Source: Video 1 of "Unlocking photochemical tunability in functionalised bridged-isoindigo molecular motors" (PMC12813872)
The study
The authors make synthetic molecules with two light-driven rotors, measure how substituents on the rotors affect their behaviour, and put one of them, motor 8, into artificial lipid membranes.

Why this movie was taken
It tests motor 8 in a membrane under illumination. No cells are filmed. The objects are giant unilamellar vesicles (GUVs) of the lipid POPC with 10 mol% of motor 8, made in sucrose solution and diluted in glucose solution of equal molarity. They are irradiated every second (405 nm in the matching figure) and imaged in epifluorescence mode on a confocal microscope. Single greyscale panel; the text available does not say which fluorophore gives the signal. The printed clock runs from 00:00 to 15:32, apparently min:s. Scale bar 20 µm.

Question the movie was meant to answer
Does irradiation change the vesicles or their membranes, and if so, how and when?

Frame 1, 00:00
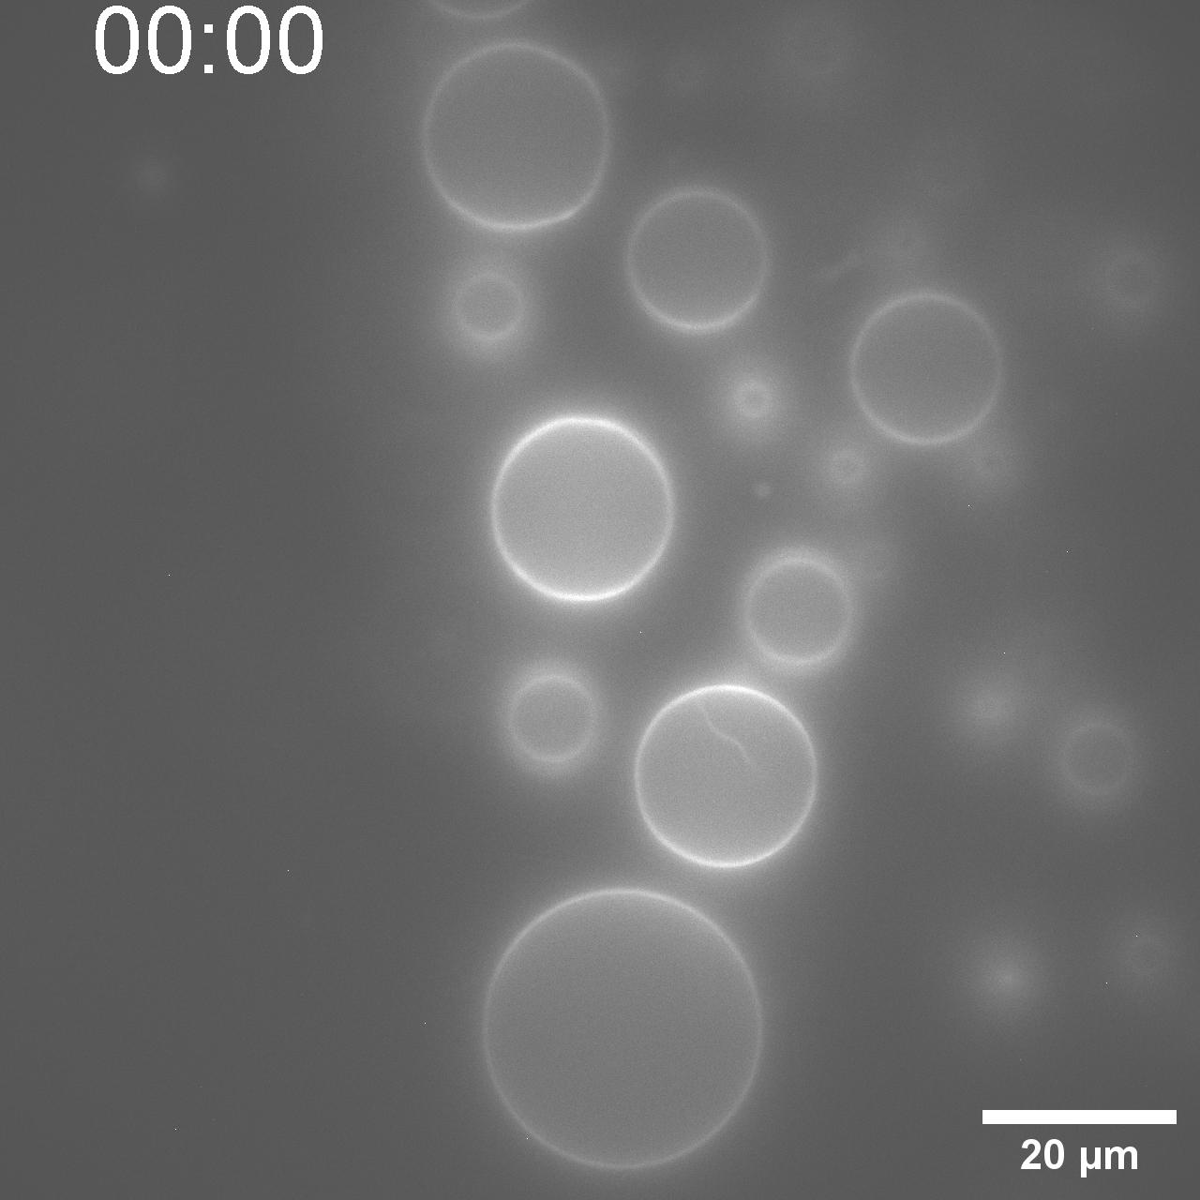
Each giant vesicle here is a closed POPC bilayer, fluid at room temperature, with motor 8 making up 10 mol%, probably lodged among the lipid chains. Sucrose inside and equimolar glucose outside keep the osmotic pressures nearly balanced, while the denser sucrose tends to settle the vesicles. Since a bilayer barely stretches and water crosses it much faster than sugar, vesicle shape reports the ratio of membrane area to enclosed volume: spare area allows undulations, buds or tubes, and its absence gives a taut sphere. Light absorbed by the motor could change the area each molecule occupies, membrane stiffness or packing; photochemical lipid oxidation or heating are alternatives to rotor motion.

At the start, the membranes are intact and the larger vesicles, about 14 to 29 µm across, are smooth and round, so they show little visible excess area. One vesicle carries a thin, bent thread across its disc, probably a lipid tubule holding reserve membrane, though a single view cannot place it inside rather than above or below. Two vesicles have much brighter rims, perhaps from extra bilayers or more fluorophore. The glow across the discs need not be dye in the lumen, because epifluorescence also collects light from membrane above and below focus.

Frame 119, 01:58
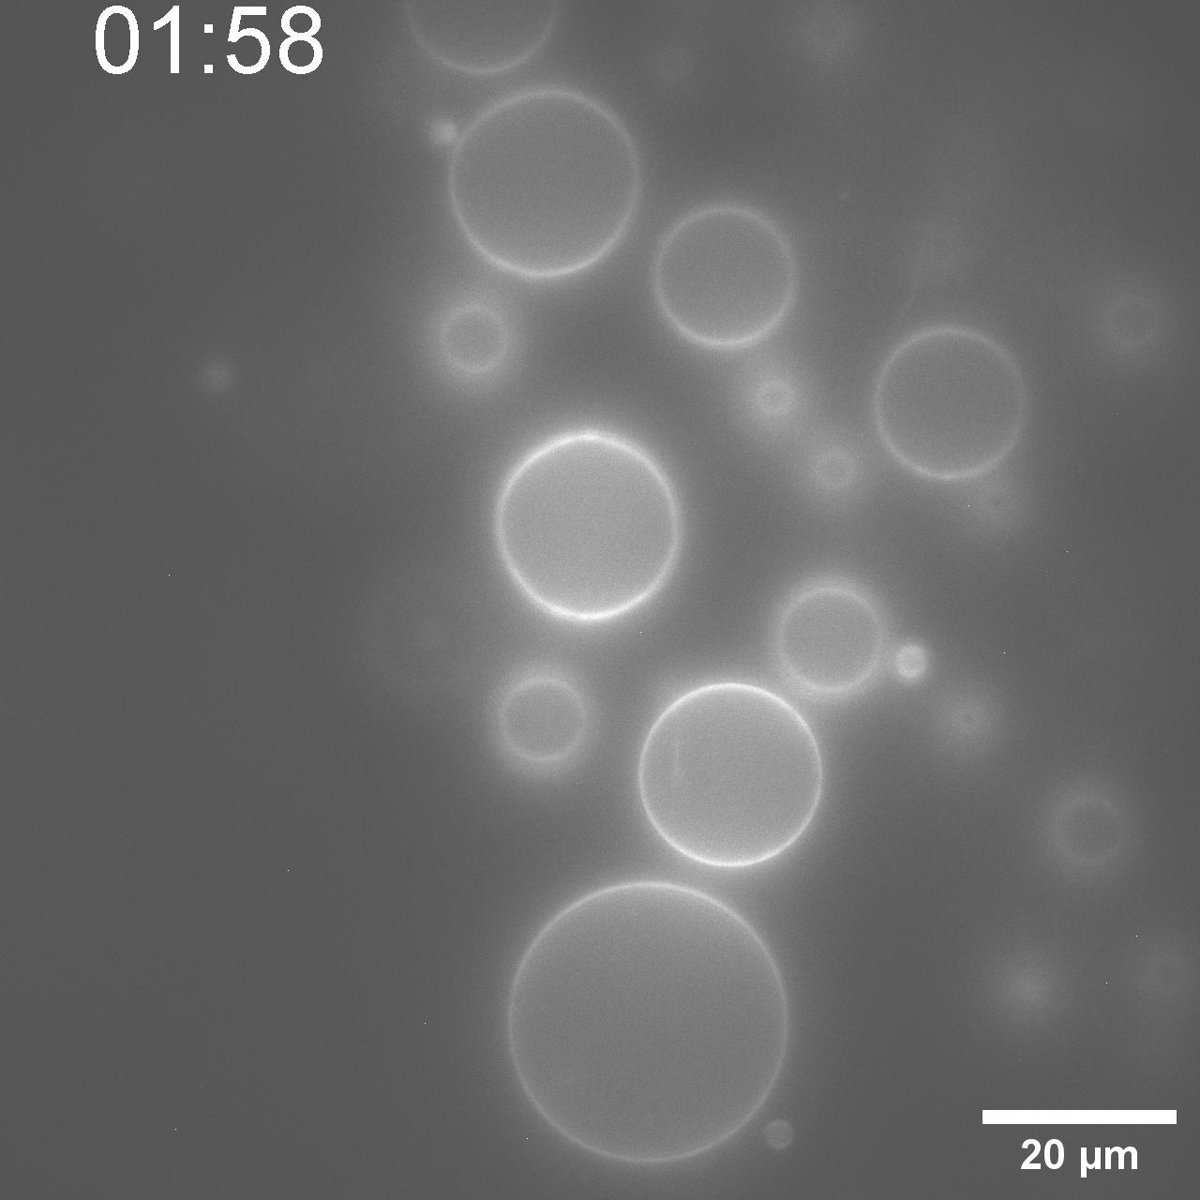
Some vesicles are now packing spare membrane into internal tubules and becoming taut as they do so. The small vesicle right of the lower bright one undulates at first, by about 1.1% of its radius. A bright strand then pokes inward from its rim at 01:04, the undulation falls about threefold, and its outline recovers from roughly 10.2 to 10.4 µm. The lower bright vesicle follows: as a rim-linked strand forms a loop between 01:36 and 01:48, its undulation drops from about 1% to 0.1% and its width rises from 18.3 to nearly 18.5 µm. Its earlier thread also ran inward from the rim, so this could be a lengthened tubule or a second one.

The largest vesicle widens from 28.4 to 28.7 µm by about 01:48, then starts to narrow. A dense, sucrose-filled vesicle that gains area at constant volume should sag and widen, so area growth is plausible; motor excitation or lipid oxidation could cause it.

The upper bright and upper large vesicles undulate by about 1% throughout without a visible tubule. The neighbour of the upper large one stays taut, so the response is uneven. A small vesicle about 3.5 µm wide wanders past with no neck, more likely drifting than budding.

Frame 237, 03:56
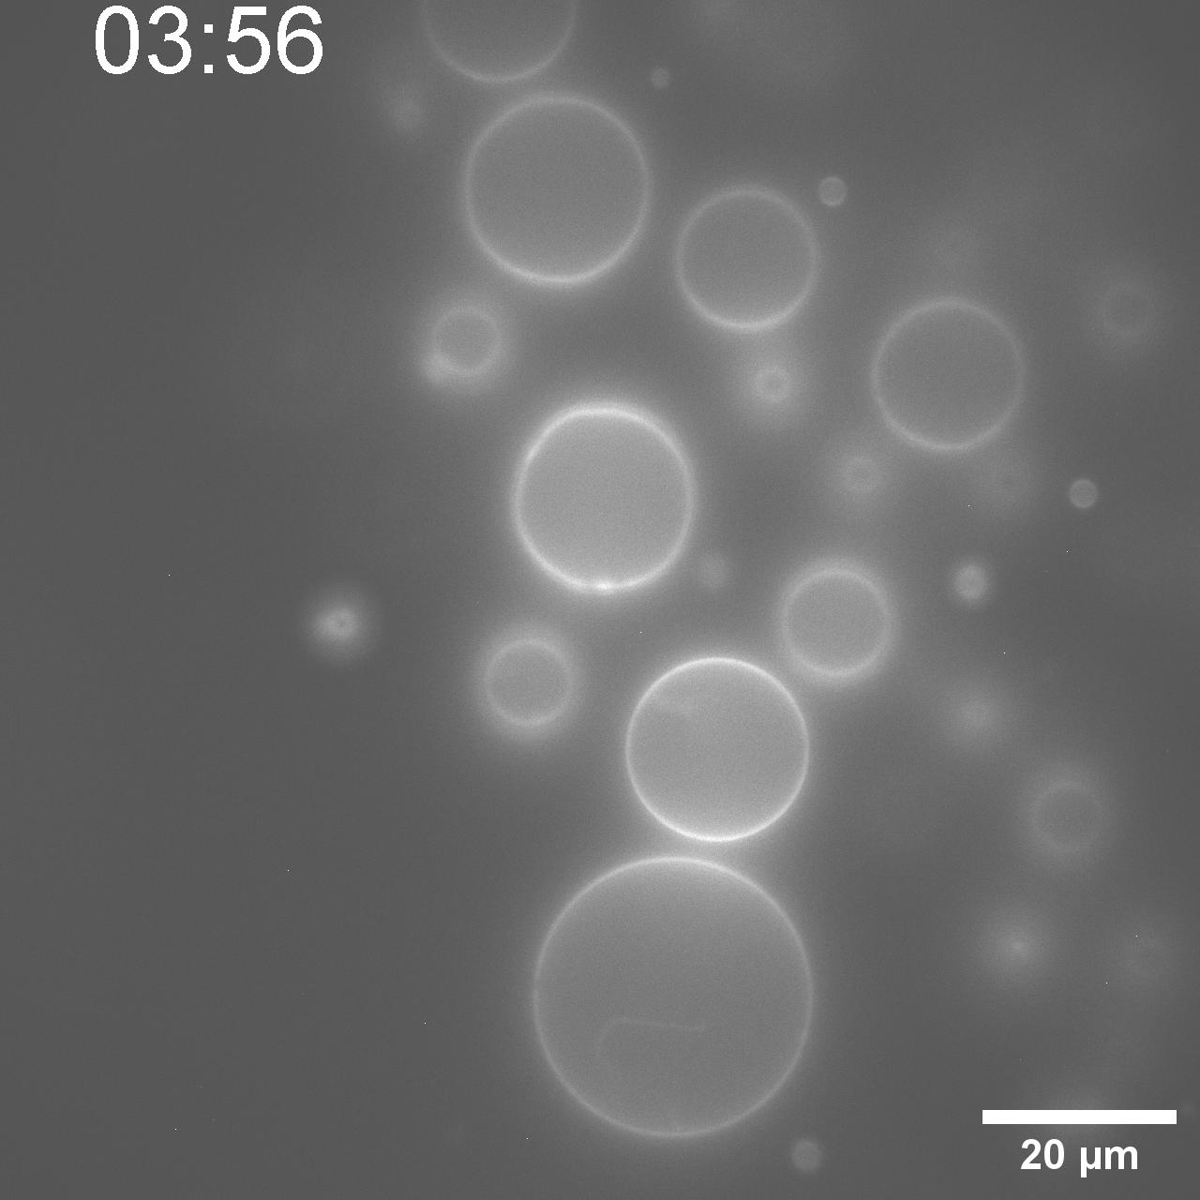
The largest vesicle has probably just formed its own lipid tubule and tightened. Its outline narrows from 28.7 µm at about 01:48 to 28.4 µm by 02:10. The first faint strand appears in its lumen at 02:00; none was seen before, and one stays in view almost continuously afterwards, reaching 10-15 µm long by 03:56. Together these fit area that had let the vesicle sag and widen being drawn into a tubule, better than an old tubule merely rotating into focus.

The lower bright vesicle stays taut, undulating by only 0.1% of its radius, while its tubule swings between a dot, a curl and a rod. The medium vesicle shows a dot and short strand from about 02:22 to 03:40, yet its undulation doubles from about 0.3% to 0.6% and its outline narrows slightly. Its spare area therefore seems to be growing faster than this tubule takes it up. The strands lie within their outlines, which favours inward tubules; elsewhere, light-generated area in vesicles doped with a photoswitchable lipid also went into lumenal nanotubes, under a salt and sugar asymmetry (PMC11187966).

The upper bright vesicle keeps undulating without a tubule and ends with a bright spot on its rim, possibly a bud or adhering lipid.

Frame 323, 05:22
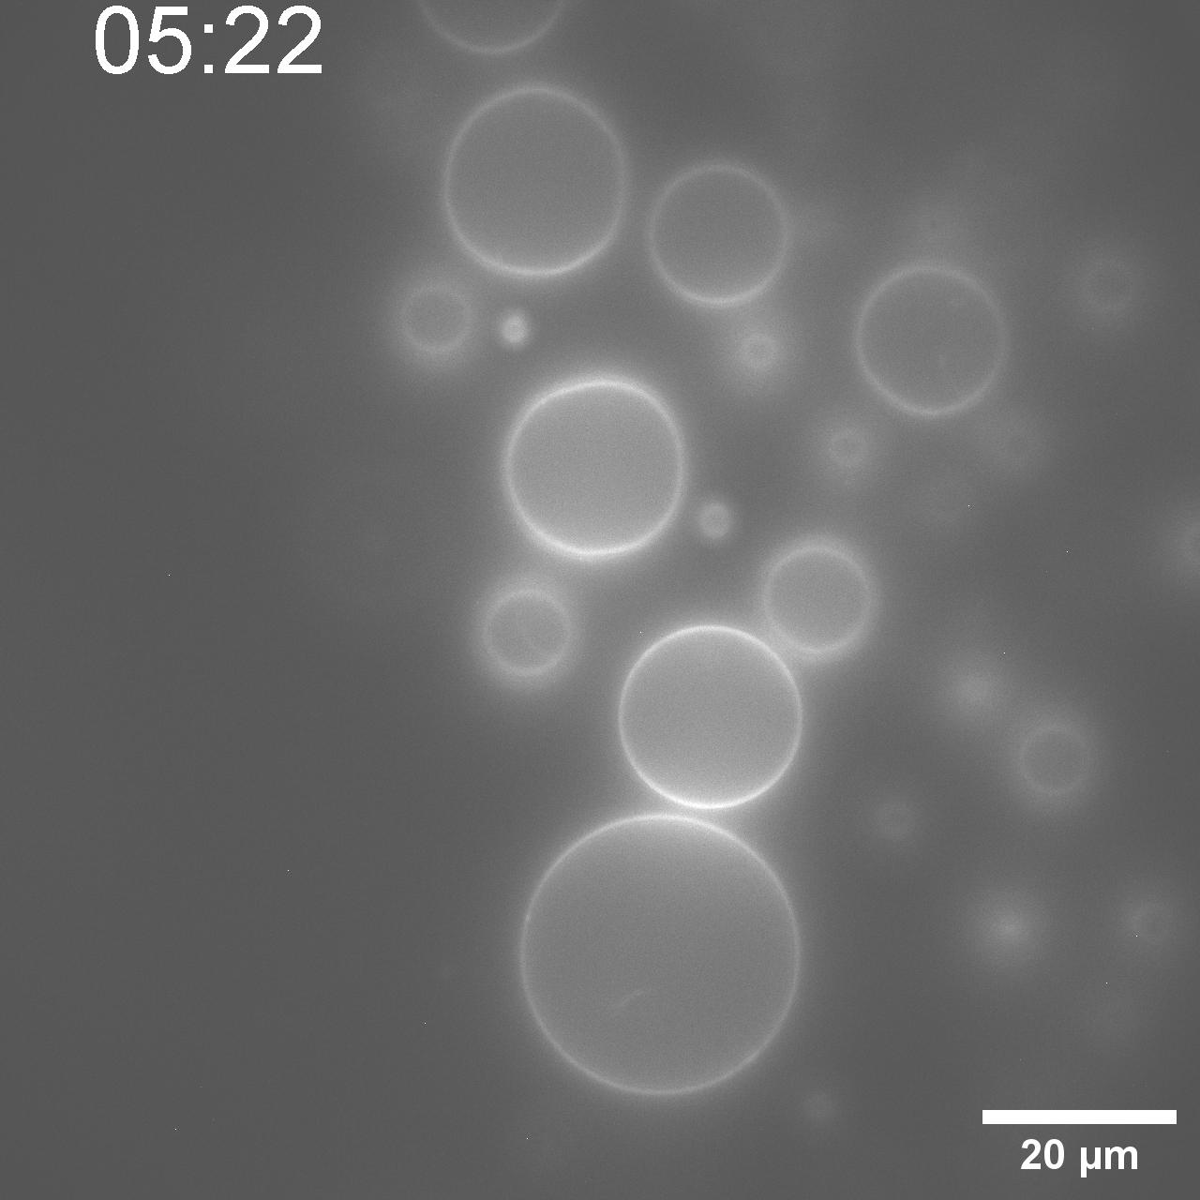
The medium vesicle's membrane is steadily gaining slack. Its undulation has risen from about 0.35% of its radius in the first minute to 0.8% now, and its outline has narrowed from 15.0 to about 14.8 µm. From about 05:08 a strand runs inward from its rim, changing from a long streak to a short curved piece by 05:22, so a tubule is present but has not yet tightened the membrane.

The upper bright and upper large vesicles undulate more strongly still, by about 1.2-1.3%, and the upper bright one ends with gently flattened arcs. They have done so since the start and show no tubule, so their slack is at least partly original. The largest and lower bright vesicles, which hold tubules, stay nearly round. That contrast suggests tubules take up the area that would otherwise feed undulations. Light-driven area gain is possible, as is lipid oxidation.

Faint strands appear in two smaller vesicles, and the largest one's tubule bends from a long thread to a dot and short rod. The bright rim spot noted earlier vanished within about 14 s, weakening the bud interpretation. A vesicle about 3-4 µm wide emerges beside that membrane with no neck, likelier passing from behind than dividing.

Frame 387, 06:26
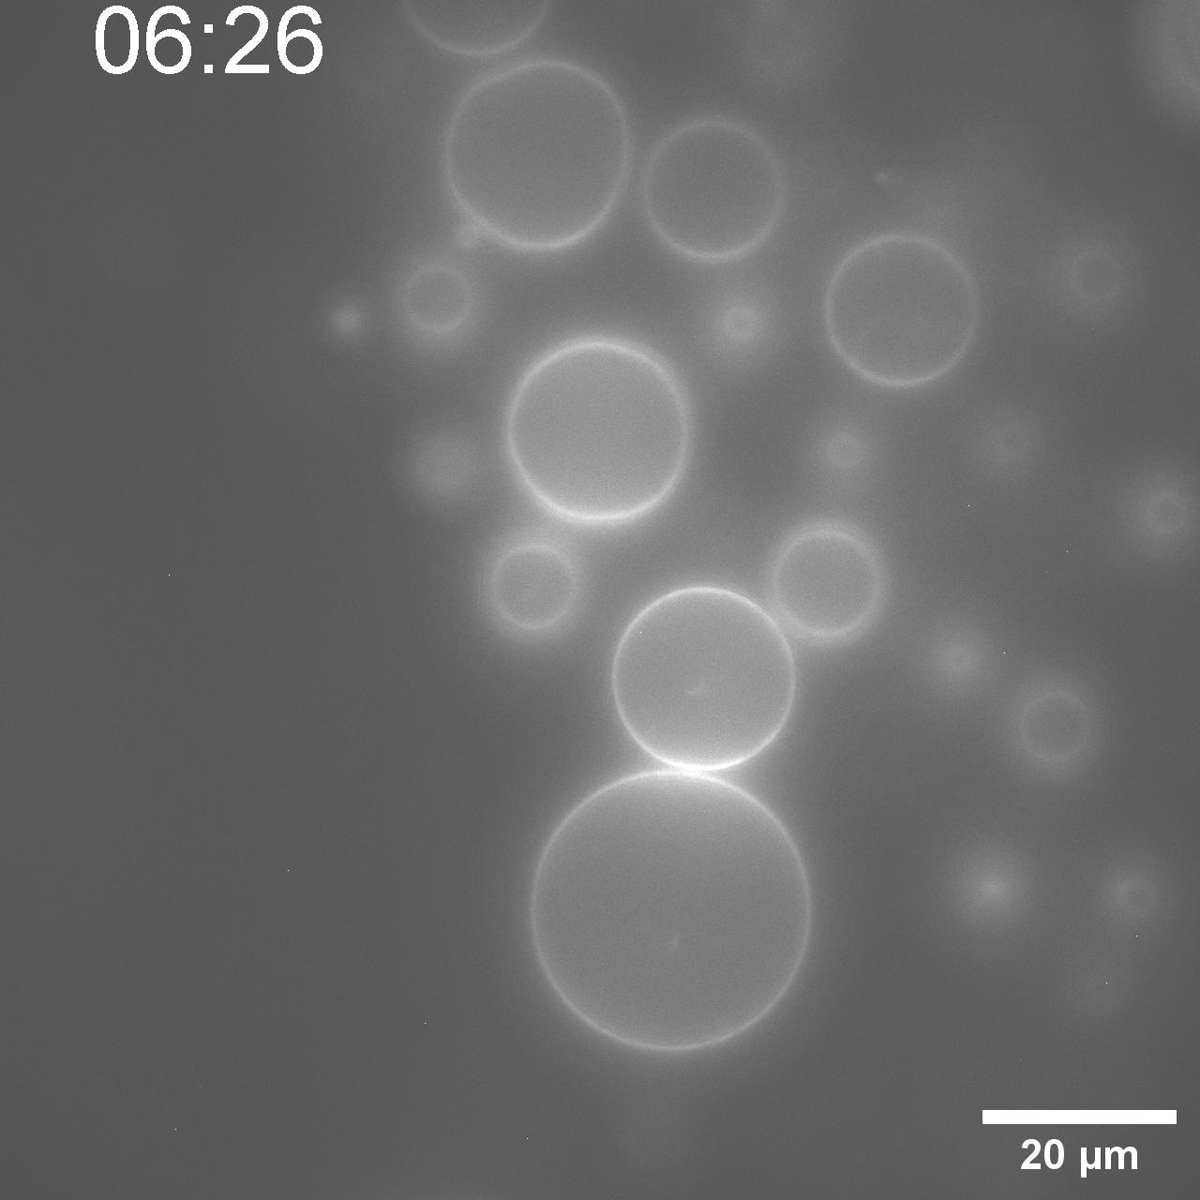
The medium vesicle's membrane suddenly becomes taut as its tubule loops into the lumen. Until 05:50 it undulates by about 0.9% of its radius. From 05:42 to 05:52 the strand, which joins the rim, lengthens in view into a large loop, and by about 05:56 the undulation has fallen to 0.25%. The outline also recovers from about 14.75 to 15.0 µm. Recovery within seconds rules out slow loss of volume as the cause of the earlier narrowing; spare area being pulled into the tubule explains both changes. Negative spontaneous curvature could drive this, perhaps from unequal sugars or motor across the two leaflets.

The upper bright and upper large vesicles, without visible tubules, stay slack. The former is elongated and faceted near 05:54-06:04 and nearly round by 06:26, when the latter is flattened along one side. Such reversals fit thermal undulation at low tension. Without a dark control, motor action cannot be separated from oxidation or initial slack.

The lower bright and largest vesicles have closed a gap of nearly 5 µm at the start to under 1 µm, and show no sign of strong adhesion or fusion. A small vesicle lingers at the upper large vesicle's rim, perhaps weakly held.

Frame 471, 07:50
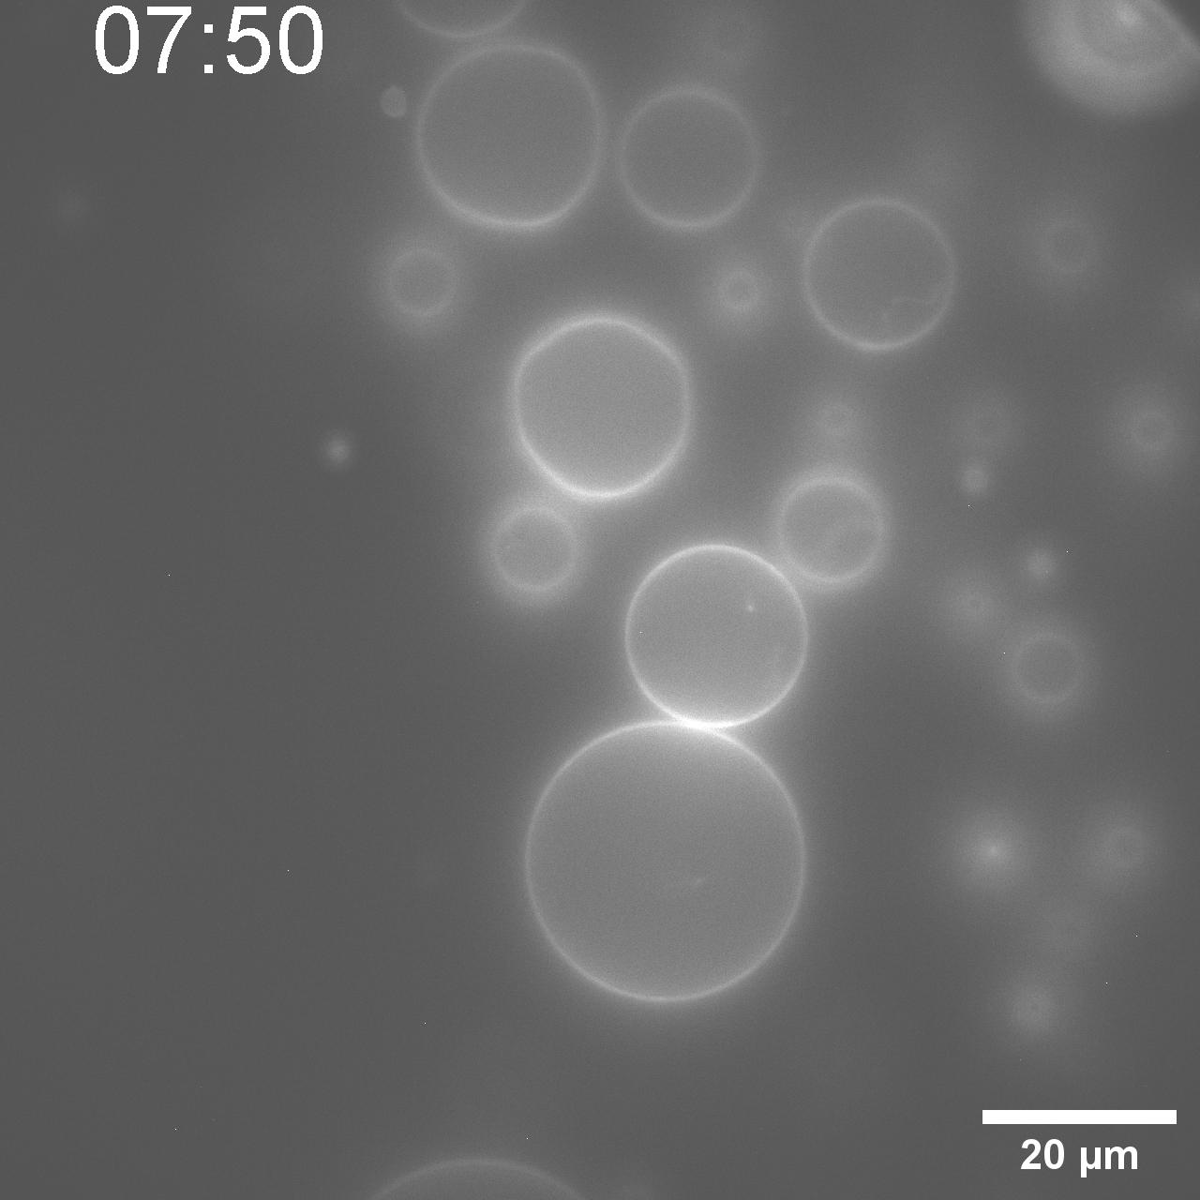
Tubules now mark the tauter vesicles. Strands have been seen in at least five: the lower bright, largest and medium vesicles and the two small ones flanking the lower bright one. A curled strand lies in the medium vesicle, which stays taut, and another crosses the small right one. In the lower bright vesicle two separate strands appear at 06:54 and a rod plus a dot at 07:36, either two tubules or one crossing focus twice; a single dot by 07:50 shows that visible length cannot measure growth.

The lower bright vesicle is also loosening again: its undulation has climbed from 0.1% of its radius after it tightened to more than 0.3%, as though spare area were still accumulating. The upper large and upper bright vesicles, with no visible tubule, undulate by 1.2-1.4%. The upper bright one is about 2% narrower than at the start. The medium vesicle's narrowing reversed when it tightened, so slack is a likelier reason than lost volume, although focus or slight deflation could contribute.

A small vesicle leaves the upper large one's rim at about 07:08, so any adhesion was weak. The lower pair drifts about 5 µm together, unfused. A bright, blurred body with concentric rings enters at the edge.

